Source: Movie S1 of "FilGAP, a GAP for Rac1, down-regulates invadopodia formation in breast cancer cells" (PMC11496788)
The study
The authors ask whether FilGAP, a protein that inactivates the small GTPase Rac1, has a role in invadopodia, the actin-rich protrusions with which tumour cells degrade extracellular matrix. They change FilGAP levels or use FilGAP mutants in cultured breast cancer cells on gelatin.

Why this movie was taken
It is the control (Mock, no siRNA) for movies of FilGAP-depleted cells. A rat mammary adenocarcinoma MTLn3 cell expressing mCherry-cortactin was plated on gelatin, serum-starved for 3 hours, given epidermal growth factor (EGF, 50 ng/ml) and imaged immediately at 37°C with a 100× objective. The single greyscale panel shows mCherry-cortactin; cortactin is a core component of invadopodia. One frame every 2 min for 1 hour (31 frames); the printed clock runs from 00:00 to 01:00, read as hours:minutes. Scale bar 10 µm.

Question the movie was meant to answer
In a control cell, does the distribution of cortactin change during the hour after EGF is added, and if so when and where?

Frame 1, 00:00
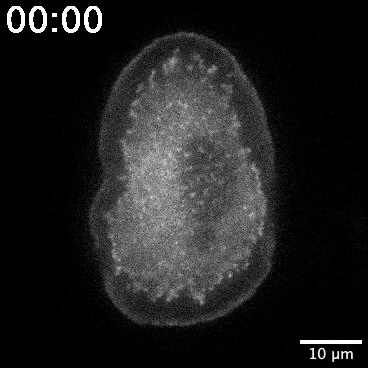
This MTLn3 carcinoma cell sits on gelatin, the matrix that its invadopodia could degrade. Cortactin binds Arp2/3 complex and branched actin filaments, so mCherry-cortactin reports both the actin network at the advancing edge and the actin core of invadopodia on the underside. In other work, EGF assembles invadopodium precursor cores containing cortactin, cofilin, N-WASP and Arp2/3 within seconds, and Arg kinase later helps stabilise them (PMC5099927). Rac1, acting through PAK1 and cortactin, can disassemble invadopodia (reviewed in PMC5388532), while FilGAP restrains Rac-driven lamellipodia (PMC10904226), so a Rac1 inactivator is of interest at both sites. This control shows how cortactin behaves with FilGAP present.

At the start, cortactin is mostly spread through the thick cell body, probably as a cytosolic pool. The dimmer area beside the centre is probably the nucleus, which largely excludes it. A thin, continuous cortactin rim follows the smooth cell margin, separated from the body by a dim, presumably flat lamella. The rim may predate EGF or be a very early response; one frame cannot tell. Several tens of small, distinct puncta line the border between body and lamella, with fewer in the nuclear region. They could be precursors, adhesion-associated actin or vesicles; without persistence or matrix degradation, they cannot be called invadopodia.

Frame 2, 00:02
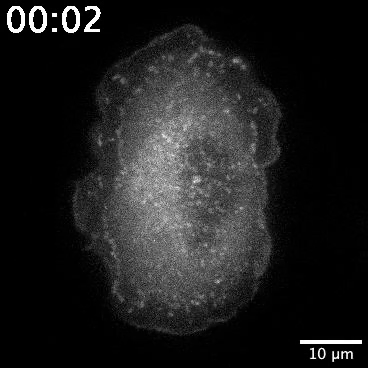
Within two minutes, the cell breaks its smooth outline into separate protruding and withdrawing sectors. Flat lobes push out by roughly 2-3 µm on both flanks, and the two ends advance by about 1 µm, while stretches between them stay put or draw in by up to about 1.5 µm. This timing fits a fast EGF response in which Rac1 and cofilin feed Arp2/3-driven actin assembly at the edge, but without an unstimulated baseline EGF cannot be proven as the cause. Cortactin still marks the margin, now as a patchier rim about a third dimmer than at the start, while the cell body keeps its brightness. The first protrusion therefore comes without added edge enrichment, and probably spreads the existing cortactin network over a longer, flatter edge.

The border between body and lamella loses its sharpness at the two ends as cytosolic signal extends outward. There, many of the puncta now lie scattered in the lamella, some close to the margin, whereas parts of both flanks still carry the original line. More puncta also show in the nuclear region, including one brighter cluster. Dozens of sites so soon after EGF would suit the rapid assembly of invadopodium precursors, but adhesion-associated actin and vesicles remain possible. At this interval I cannot match individual puncta, so nothing yet shows the persistence expected of invadopodia.

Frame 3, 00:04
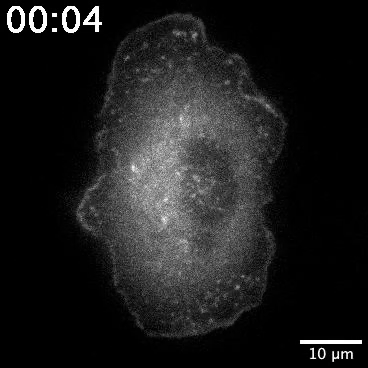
The cell is now concentrating its protrusion into fewer sectors. One end pushes forward another 2 µm as a rounded lobe while its shoulder draws in. The opposite end advances on one side and withdraws on the other. Of the two flank lobes, one extends slightly and the other narrows and pulls back a little. This turnover suggests that Arp2/3-driven assembly competes locally with contraction or edge collapse.

Cortactin now brightens along one stretch of the extending flank lobe to about twice the typical rim level, the clearest edge enrichment so far, consistent with denser branched actin there, though a folded or ruffling edge would look similar. The rim of the shrinking lobe also brightens, so cortactin level alone does not predict advance.

The line of border puncta has given way to a field of small puncta spread through the thin lamella at both ends. These could be invadopodium precursors, young adhesions or vesicles. A few brighter puncta appear in the body on the thicker side, the brightest about midway between nucleus and flank and barely visible two minutes earlier. The cluster beneath the nuclear region stays in nearly the same place, making it the first candidate for a stable structure, but two frames are too few to call it an invadopodium.

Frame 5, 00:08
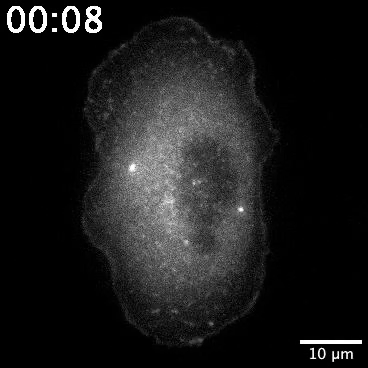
Cortactin is now gathering at a few discrete sites in the cell body while most of its small puncta fade: fewer than half of those present at 00:04 remain detectable, with the loss strongest in the lamella at both ends. In the thicker body, midway between nucleus and flank, the punctum from 00:04 holds its place, brightens by 00:06 and stays bright at 00:08. A second, at the opposite edge of the nucleus, goes from barely detectable at 00:06 to bright at 00:08. Growth in place suggests local recruitment, as expected of invadopodium precursors nucleating Arp2/3-branched actin, but an endosomal actin patch is possible and nothing here shows matrix degradation. Several other body puncta brighten at 00:06 and are lost or dim by 00:08. Most assemblies seem transient, as precursors that fail to stabilise would be; a focus shift could contribute, although the cell edge stays equally sharp. The subnuclear cluster, my earlier stable candidate, has shrunk to a faint pair.

The margin keeps turning over: one shoulder of the cell spreads about 4 µm and the opposite end gains 1-2 µm, while both flank lobes draw back by 1-2 µm. The bright stretch of edge cortactin at 00:04 has gone, and the rim as a whole is now little more than half as bright as at the start.

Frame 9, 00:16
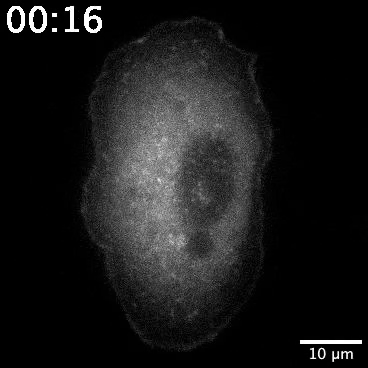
The cell is dismantling both of its bright cortactin assemblies, so neither has stabilised as a mature invadopodium would. The thicker-body punctum loosens into a broader, dimmer patch at 00:10-00:12 and is lost in the background by 00:14, as if its actin core were dispersing. The one across the nucleus stays compact through 00:12, weakens at 00:14 and is gone by 00:16. These lifetimes of about 10 minutes or less suit precursors that fail to stabilise, but also endosomal actin patches. The nucleus becomes sharper, so a focal-plane shift may contribute, yet it cannot easily explain two structures fading at different times and in different ways.

The small lamellar puncta are also nearly all lost by about 00:12. Weaker puncta keep turning over beside the nucleus. The cluster I called subnuclear lies within the nuclear outline in this view, and could be below, above or inside it.

The cell reaches its greatest length at about 00:12, roughly 55 µm against 47 µm at the start, then begins to shorten; one end narrows as its side withdraws about 2-3 µm. The cortactin rim stays at about half its starting brightness while the body has changed little. Sixteen minutes after EGF, the lasting change is therefore a loss of cortactin from rim and peripheral puncta, with no lasting gain elsewhere.

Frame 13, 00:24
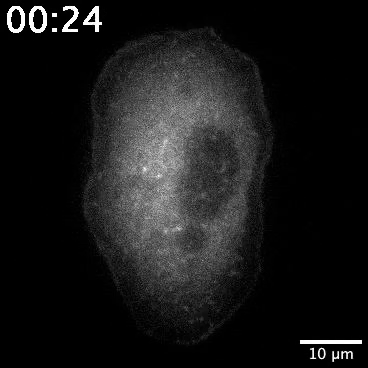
Cortactin keeps assembling at small sites beside the nucleus, but the cell still does not hold them for long. At the nucleus's shoulder on the thicker-body side, a loose cluster brightens by 00:18, compacts at 00:20, dims at 00:22 and is reduced to a faint streak by 00:24, all in one place. Such local gain and loss suits a short-lived branched-actin assembly, either an invadopodium precursor or an actin patch on a vesicle.

A mid-body punctum is more promising: it sits at nearly the same position at 00:16 and 00:24, though it is faint at 00:18-00:20, so one persistent site or repeated assembly would both fit. A brighter neighbour joins it by 00:24. Beside the small round cortactin-poor compartment, perhaps a vacuole or nuclear lobe, a diffuse patch gives way to a punctum and then a short row, hinting at membrane-associated actin. The cluster within the nuclear outline fades.

One cell end withdraws about 1.5-2 µm and the other about 1 µm, and the margin smooths, with no sustained cortactin enrichment in its rim.

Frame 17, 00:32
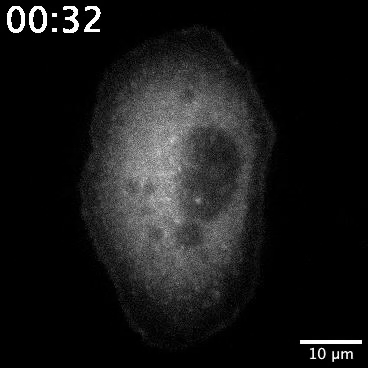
The cell fails to keep its most promising mid-body cortactin site: the older punctum is gone by 00:26, and its neighbour is already faint then and lost by about 00:28, weakening the case for a maturing invadopodium. The streak at the nucleus's shoulder also disappears by 00:30. Where the nucleus meets the round cortactin-poor compartment, the short row resolves into one punctum that persists, with a dip at 00:28, from 00:26 to 00:30 and is faint by 00:32. Another gathers within the nuclear outline from 00:28 and is compact at 00:30-00:32, close to where the earlier cluster faded, so this region may assemble actin repeatedly.

Several small, round cortactin-poor compartments become distinct in the body. They could be vacuoles or macropinosomes, since EGF stimulates macropinocytosis in other cells (PMC9012786), but a focal plane moving above the ventral surface would also reveal them and dim basal puncta and the rim.

One end narrows as its shoulders withdraw about 1-2.5 µm, while both flanks bulge by 1 µm or less. Half an hour after EGF, cortactin remains mostly diffuse.

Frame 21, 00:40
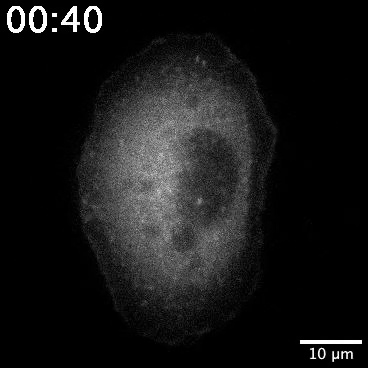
The cell now keeps one cortactin assembly longer than any before it. The punctum within the nuclear outline stays in place through 00:40, at least 10 minutes as a compact spot. It is brightest around 00:36-00:38 and somewhat weaker at 00:40. Sustained local recruitment would suit an invadopodium precursor beneath the nucleus that is beginning to stabilise, but an actin-coated vesicle or a nuclear body remains possible, since its depth and any matrix degradation are unseen.

Other assemblies remain brief and shift toward the thin periphery. Small puncta scatter near one end at 00:36, mostly dim or change by 00:38, and a pair appears near the opposite end at 00:40. They could be adhesion-associated actin, vesicles or new precursors.

The thicker-body flank fills its shallow notch by about 1 µm, with a patchy cortactin edge at 00:38 reduced to a small cluster by 00:40, probably a short-lived ruffle. The end bearing the new pair withdraws by just over 1 µm. Most cortactin is still diffuse.

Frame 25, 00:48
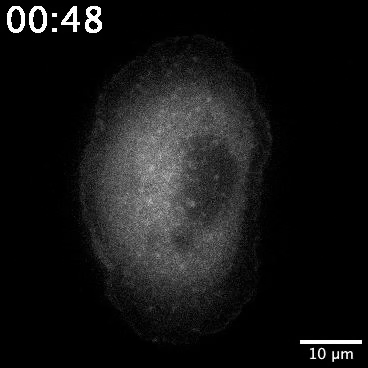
The cell keeps its longest-lived cortactin assembly, but that assembly no longer stays fixed. The punctum within the nuclear outline remains compact through 00:46, then drifts toward the thicker-body edge of the nucleus, about 1-1.5 µm in all and mostly after 00:44. By 00:48 it looks dimmer and broader, perhaps split in two. The nuclear outline stays nearly centred on the same place, so whole-cell drift is unlikely; the round compartment, however, shifts about 1 µm in the same direction over this interval, mainly before the punctum does. Both may be carried by the cytoplasm or cortex around the nucleus. After some 18 minutes, movement and loosening fit an actin-coated vesicle or a motile, unstabilised precursor better than a matrix-anchored mature invadopodium, though not decisively. A shift in focal plane could contribute to the dimming.

Other assemblies stay brief: a punctum beside the round compartment at 00:42 is gone by 00:44, the peripheral pair dims, and a faint new spot appears within the nuclear outline at 00:48.

The thicker-body flank puckers, with cortactin-bright edge segments at 00:42-00:44 that fade by 00:46, probably a passing ruffle or fold. The opposite flank's corner rounds and withdraws by less than 1 µm. Most cortactin remains diffuse.

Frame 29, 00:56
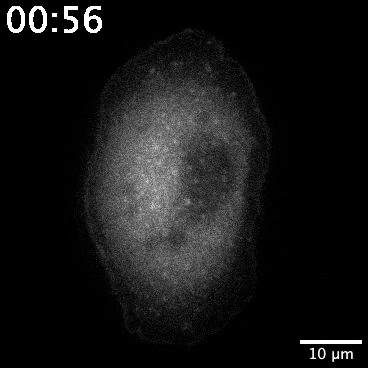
The cell still maintains one cortactin assembly while its others turn over within minutes. The long-lived punctum at the nuclear edge is compact again at 00:50 and remains through 00:56, dimming somewhat, about 26-28 minutes after it first gathered if it is the same structure. Its net shift of under 1 µm roughly matches that of the nearby round compartment, so it seems to move with its surroundings rather than through them. This weakens my 00:48 reading of a loosening, mobile structure: a persistent invadopodium precursor is again plausible, although an actin-coated vesicle held beside the nucleus would look the same.

Elsewhere, a punctum brightens at the nucleus's opposite edge by 00:52 and is gone by 00:54. Beside the round compartment, a weak spot at 00:50 fades at 00:52, and a very bright, compact one stands within 1 µm of it at 00:54 before vanishing two minutes later. It looks like a real small structure, perhaps a vesicle or a burst of actin assembly, but is too brief for a stable invadopodium. Scattered puncta near one end also change between frames.

That end narrows and its tip advances about 1 µm, while the thicker-body flank withdraws about 1 µm. The rim stays thin, and most cortactin stays diffuse.

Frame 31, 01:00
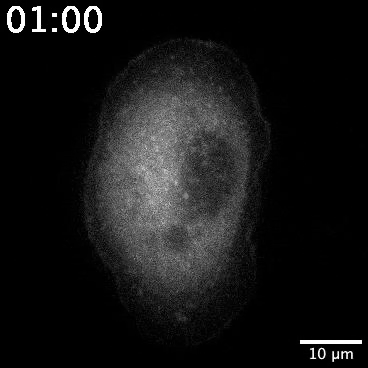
At the end of the hour, the cell still keeps its one long-lived cortactin assembly. The punctum at the nuclear edge is compact through 01:00, about 30 minutes if it is the same structure, but it shifts about 0.8 µm toward the nuclear interior by 00:58 and then about 1.5 µm back and beyond by 01:00, without the round compartment following. My 00:56 reading of it as moving only with its surroundings was too firm: a tethered vesicle or an incompletely anchored precursor fits equally well. A fainter punctum beside it at 00:58 is gone two minutes later.

A loose cortactin cluster near one end moves 1.5-2 µm toward the body in four minutes, suggesting retrograde actin flow or vesicle transport, and that end draws in slightly. Puncta at the opposite end mostly fade, and that end withdraws about 1.5 µm and rounds up. The round compartment looks larger and sharper, by swelling or a focus shift.

Overall, this control cell shows early margin remodelling, an early loss of cortactin from its rim and peripheral puncta, and then brief assemblies. It ends about as long as it began but covering a slightly smaller area, with no lasting gain of cortactin at the edge or at many invadopodium-like sites.

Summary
EGF is known to drive Arp2/3-dependent actin assembly both in lamellipodia and in invadopodium precursors, which form within seconds (PMC5099927); mCherry-cortactin reports these networks over a cytosolic pool. At 00:00 this cell has a smooth, continuous cortactin rim and tens of puncta along the border between body and lamella. By 00:02 its margin breaks into protruding and withdrawing sectors, and by 00:04 puncta are scattered through the thin lamella at both ends. Most are lost by 00:08 and nearly all by about 00:12, while the rim falls to about half its brightness. Two bright puncta, one in the thicker body and one at the nucleus's far edge, are built by 00:08 and gone by 00:14-00:16. The cell lengthens from about 47 to 55 µm by 00:12, then slowly shortens to about 47 µm by 01:00. Later assemblies mostly last minutes. One punctum within the nuclear outline gathers from 00:28 and, if it is a single structure, lasts to 01:00, drifting about 2 µm overall. The cell thus responds early at its margin and in its puncta, while most cortactin remains diffuse.

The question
Yes for whether, when and where; only partly for what it means. Cortactin distribution changes mainly in the first 12 minutes: puncta scatter from the body-lamella border into the lamella (00:00-00:04) and then disappear, the rim dims, and two bright puncta come and go in the body (compare 00:00, 00:04, 00:08 and 00:16). Later change is small and local, chiefly the punctum at the nuclear edge (00:30-01:00), with brief edge enrichment at 00:04 and, on the thicker-body flank, at 00:38-00:44. I saw no lasting enrichment at the edge and no build-up of many invadopodium-like sites. The movie cannot show that EGF caused the changes, because it has no pre-EGF baseline, or that any punctum was an invadopodium. Bleaching cannot explain the rim's early loss, because the body keeps its brightness, and the edge stays equally sharp; a small focus shift could still exaggerate the loss of puncta.

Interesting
1. The early puncta scatter and vanish within about 12 minutes. They could be invadopodium precursors that fail to stabilise, or adhesion-linked actin dismantled as the cell spreads. A GFP-expressing control cell from the same study also shows puncta most numerous at about 00:04 and few by 00:12-00:14, which favours biology over focus. Confidence is moderate in the event and low in identity. Two-colour TIRF with TKS5 or paxillin, begun before EGF, would test this.

2. The long-lived punctum makes excursions of about 1 µm yet outlasts the others in this cell. It could be a precursor failing to anchor, or an actin-coated vesicle held near the nucleus. Its 30 minutes do not exclude an invadopodium, since these average about 17 minutes in mouse fibroblasts and longer when turnover is blocked (PMC5388532). I am confident that a punctum persists, but not of its identity or continuity. Confocal stacks with TKS5, a late-endosome marker and fluorescent gelatin would separate these.

3. The round cortactin-poor compartment lies close to the nucleus at 00:06-00:08, is clearly separate by about 00:12, and drifts about 4 µm along the cell body by 01:00 while the nucleus moves little, if it is one structure. It could be a vacuole, a macropinosome or a nuclear fragment; confidence in movement is moderate and in identity low. H2B labelling and dextran uptake would tell.

